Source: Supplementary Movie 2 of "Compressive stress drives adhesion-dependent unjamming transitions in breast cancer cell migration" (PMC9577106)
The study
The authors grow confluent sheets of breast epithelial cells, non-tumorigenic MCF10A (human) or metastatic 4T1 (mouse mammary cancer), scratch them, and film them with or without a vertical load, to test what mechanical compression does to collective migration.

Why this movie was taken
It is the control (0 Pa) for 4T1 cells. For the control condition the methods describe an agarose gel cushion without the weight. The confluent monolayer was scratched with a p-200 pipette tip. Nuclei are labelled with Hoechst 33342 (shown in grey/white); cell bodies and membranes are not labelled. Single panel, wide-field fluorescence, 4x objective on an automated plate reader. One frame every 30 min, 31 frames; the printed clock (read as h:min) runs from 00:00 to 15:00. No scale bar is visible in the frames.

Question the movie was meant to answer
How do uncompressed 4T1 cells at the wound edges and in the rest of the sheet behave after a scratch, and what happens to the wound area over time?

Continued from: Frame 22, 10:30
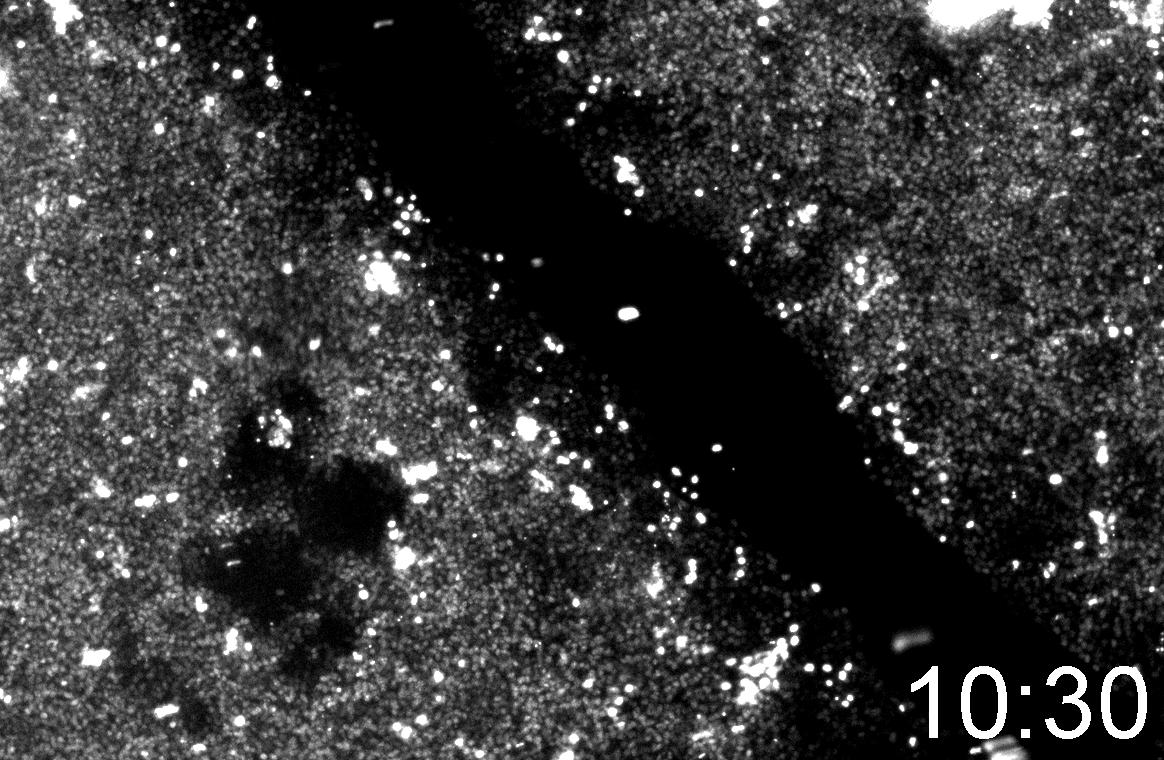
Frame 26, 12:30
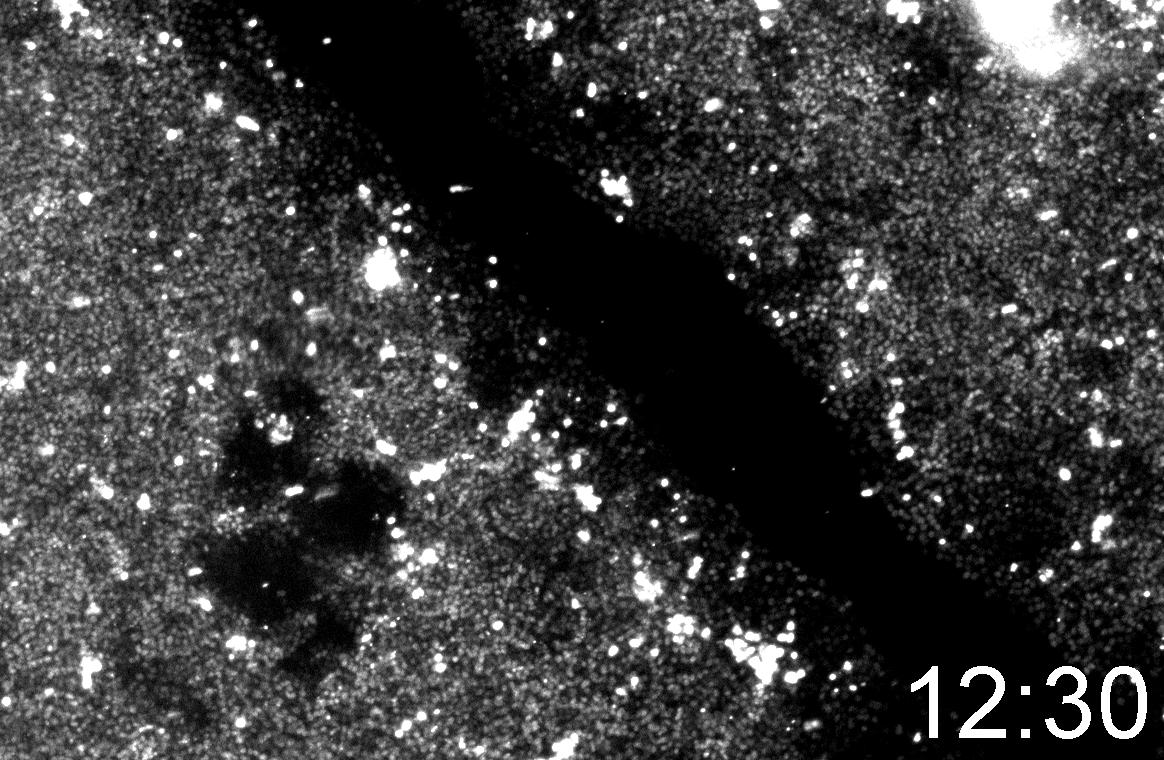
Both living 4T1 margins continue their slow advance, and the wound is down to about 60% of its starting width. Over these two hours the upper-right front gains about two nuclear diameters and the lower-left front between one and two. On the lower-left, faint nuclei spread further around and beyond the bright fringe nuclei, which lag behind them. Across the wound, a bright cluster on the upper stretch shifts inward by one to two nuclear diameters, carried along with the faint layer around it.

The faint cells probably crawl and spread, drawing on the crowded sheet behind them; the front is loose and broad, without clear fingers. The layer still moves fastest at the edges and hardly at all deep in the sheet. Division may contribute, and better dye uptake or focus could reveal cells already there, though the shift of whole groups of nuclei supports real movement. The middle stretch of the upper-right margin still lags, so the wound keeps a bulge there.

Some bright bodies at the lower-left edge still vanish: several that stood out beyond the faint front at 10:30 are gone by 11:30, probably detached cells or loose material. The internal gaps remain open, so movement is not filling every free space.

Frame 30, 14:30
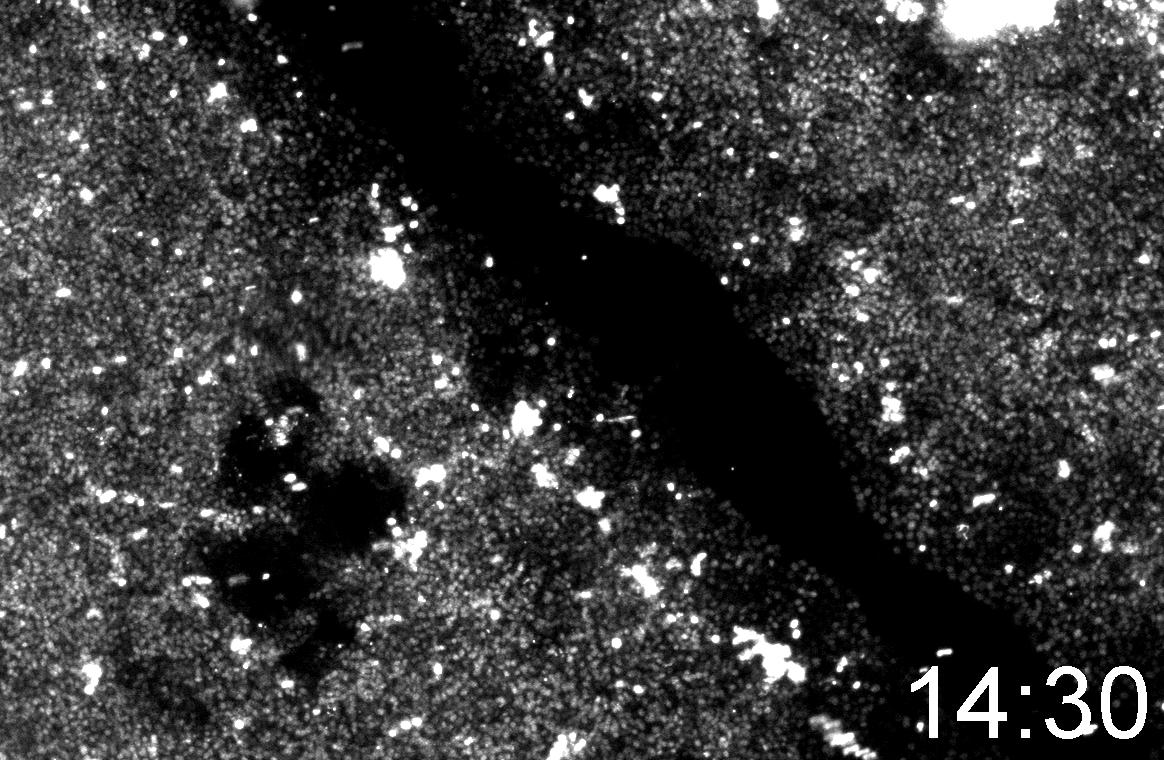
The living 4T1 margins keep advancing slowly from both sides, and the wound narrows to a little over half its starting width while staying open. Narrowing is similar in its upper and lower halves, although the middle stretch of the upper-right margin still lags. Faint nuclei extend the front gradually. Attached bright groups near both edges also shift about one nuclear diameter inward, including the upper-right cluster already moving and several lower-left clusters. Bright cells around the internal gaps barely shift, so the whole field is not drifting. Movement concentrated near the wound fits edge cells crawling and neighbours being carried along through cell contacts, although division and spreading could contribute.

Bright cells are still lost. A trio on the upper-right edge drops to two by 13:30 and one by 14:00, while faint nuclei remain around it, as expected if dying cells detach from a living layer. A nearby row draws together into a clump, probably through local contraction. The bright row abruptly appearing at the lower end by 13:30 is probably settled debris. Internal gaps remain largely open.

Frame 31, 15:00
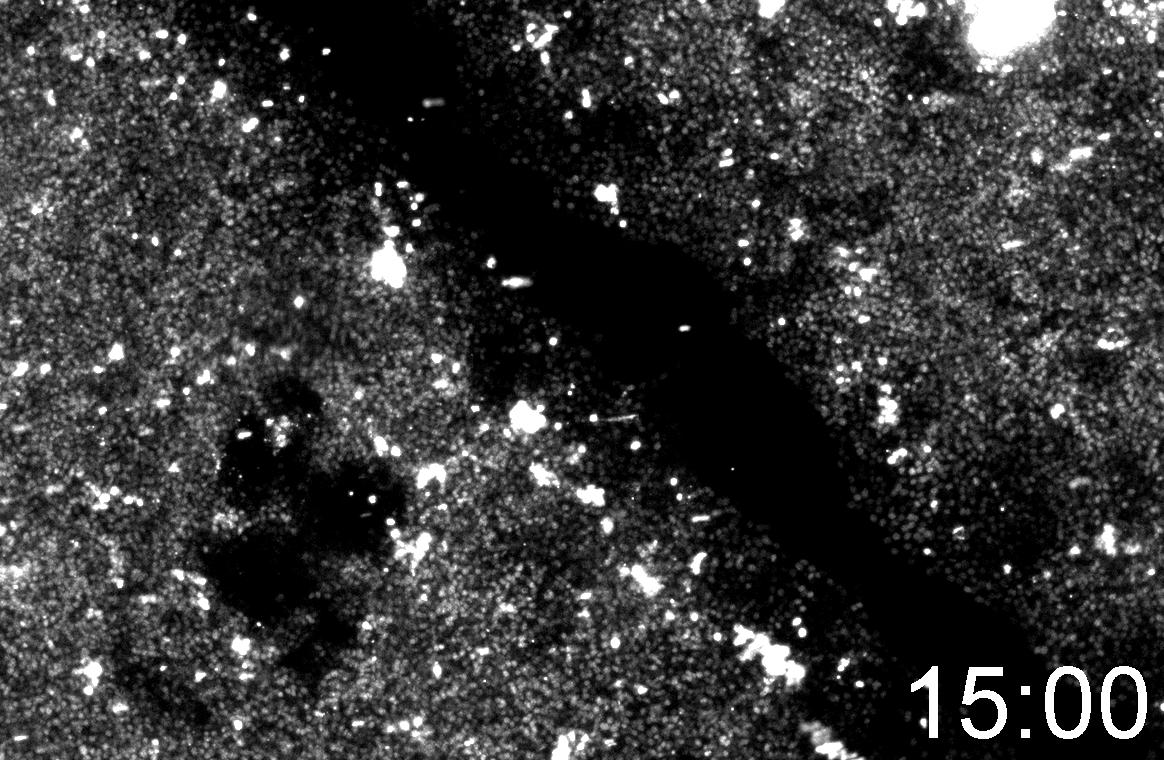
The uncompressed 4T1 sheet ends at 15:00 with its wound about half its starting width and still open. Over this last half hour the faint nuclei at both fronts hold nearly the same positions, as expected when an advance this slow is sampled over 30 minutes. Nuclei near the edges lie modestly farther apart than those in the crowded interior, which fits cells spreading and crawling into free space faster than division refills the layer behind them. No leader-cell fingers are evident.

Bright material turns over much faster. An elongated body behind the upper-right margin leaves its place, with continuous faint nuclei where it lay, so it was probably loose. Single bright bodies in the internal gaps also vanish or appear, so my earlier reading of bright cells there as attached holds only for the persistent cluster.

The gaps remain open. Overall, without added load, the sheet waited about four hours and then closed slowly and steadily, while bright cells were being lost from its edges.

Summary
A torn 4T1 sheet can close by edge cells gripping the substrate, crawling and pulling neighbours along, with division adding cells behind. Hoechst shows only the nuclei, so crawling is inferred from where nuclei go. For about four hours the fronts barely moved, while edge nuclei brightened from about 01:00. From about 04:30 the faint, living nuclei of the upper-right sheet moved steadily into the wound, by roughly one nuclear diameter per hour. The lower-left front advanced at about half that rate, clearly only after about 07:00. The layer behind both edges moved fastest between 08:00 and 09:00 and a little slower afterwards.

A second process ran alongside. Bright nuclei disappeared from the lower-left fringe in groups, mainly from 05:00 on, probably as scraped cells died and detached. Both fronts stayed broad, without distinct leader fingers. The large gaps inside the lower-left sheet persisted, and large bright masses came and went as debris.

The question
The movie answers much of it. Uncompressed 4T1 cells wait about four hours, then advance from both sides. The wound keeps about 91% of its width at 06:00, 82% at 08:30, 71% at 10:30, 61% at 12:30 and 52% at 15:00. Its area also falls to about half. Closure is uneven: some stretches are down to about a third of their starting width, while the middle stretch of the upper-right margin lags at about 60 to 70%. In the rest of the sheet, movement toward the wound falls off with distance, from about half a nuclear diameter per hour near the edge to almost none some thirty or more nuclei behind it on the lower-left. Crawling, spreading and division cannot be separated. In the companion films, a compressed 4T1 field closes by about 09:30 and an uncompressed MCF10A field is nearly closed at 15:00. With one field each, that suggests faster closure under load but does not prove it.

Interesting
First, wound margins advance while internal gaps stay open. The gaps may have altered substrate, obstructing material or stable, non-polarized edges; contact with the agarose is another possibility. I am confident of the persistence, not the cause. Matrix staining, actin imaging and fresh gaps made with a removable insert, with and without agarose, would help.

Second, bright nuclei concentrate at the cut and disappear while faint nuclei take over the front. Dying edge cells may be shed, and their presence may slow the lower-left side: in another epithelial sheet, cell lysate or reactive oxygen species hindered movement (PMC3167843). I am moderately confident of the shedding; the link to speed is a guess, and dye uptake or phototoxicity could contribute. Caspase and membrane-integrity markers, a lower Hoechst dose and a genetically encoded nuclear label would test this.

Third, speed falls with distance from the edge, and nuclei become modestly sparser at the late fronts. Front cells may pull and stretch the layer behind; in DA3 tumour sheets, coordinated migration spreads backward from the wound edge (PMC4109844). I am confident of the gradient but unsure of its origin. Membrane labelling, traction-force maps and EdU labelling with division blocked would separate pulling, pushing and growth.

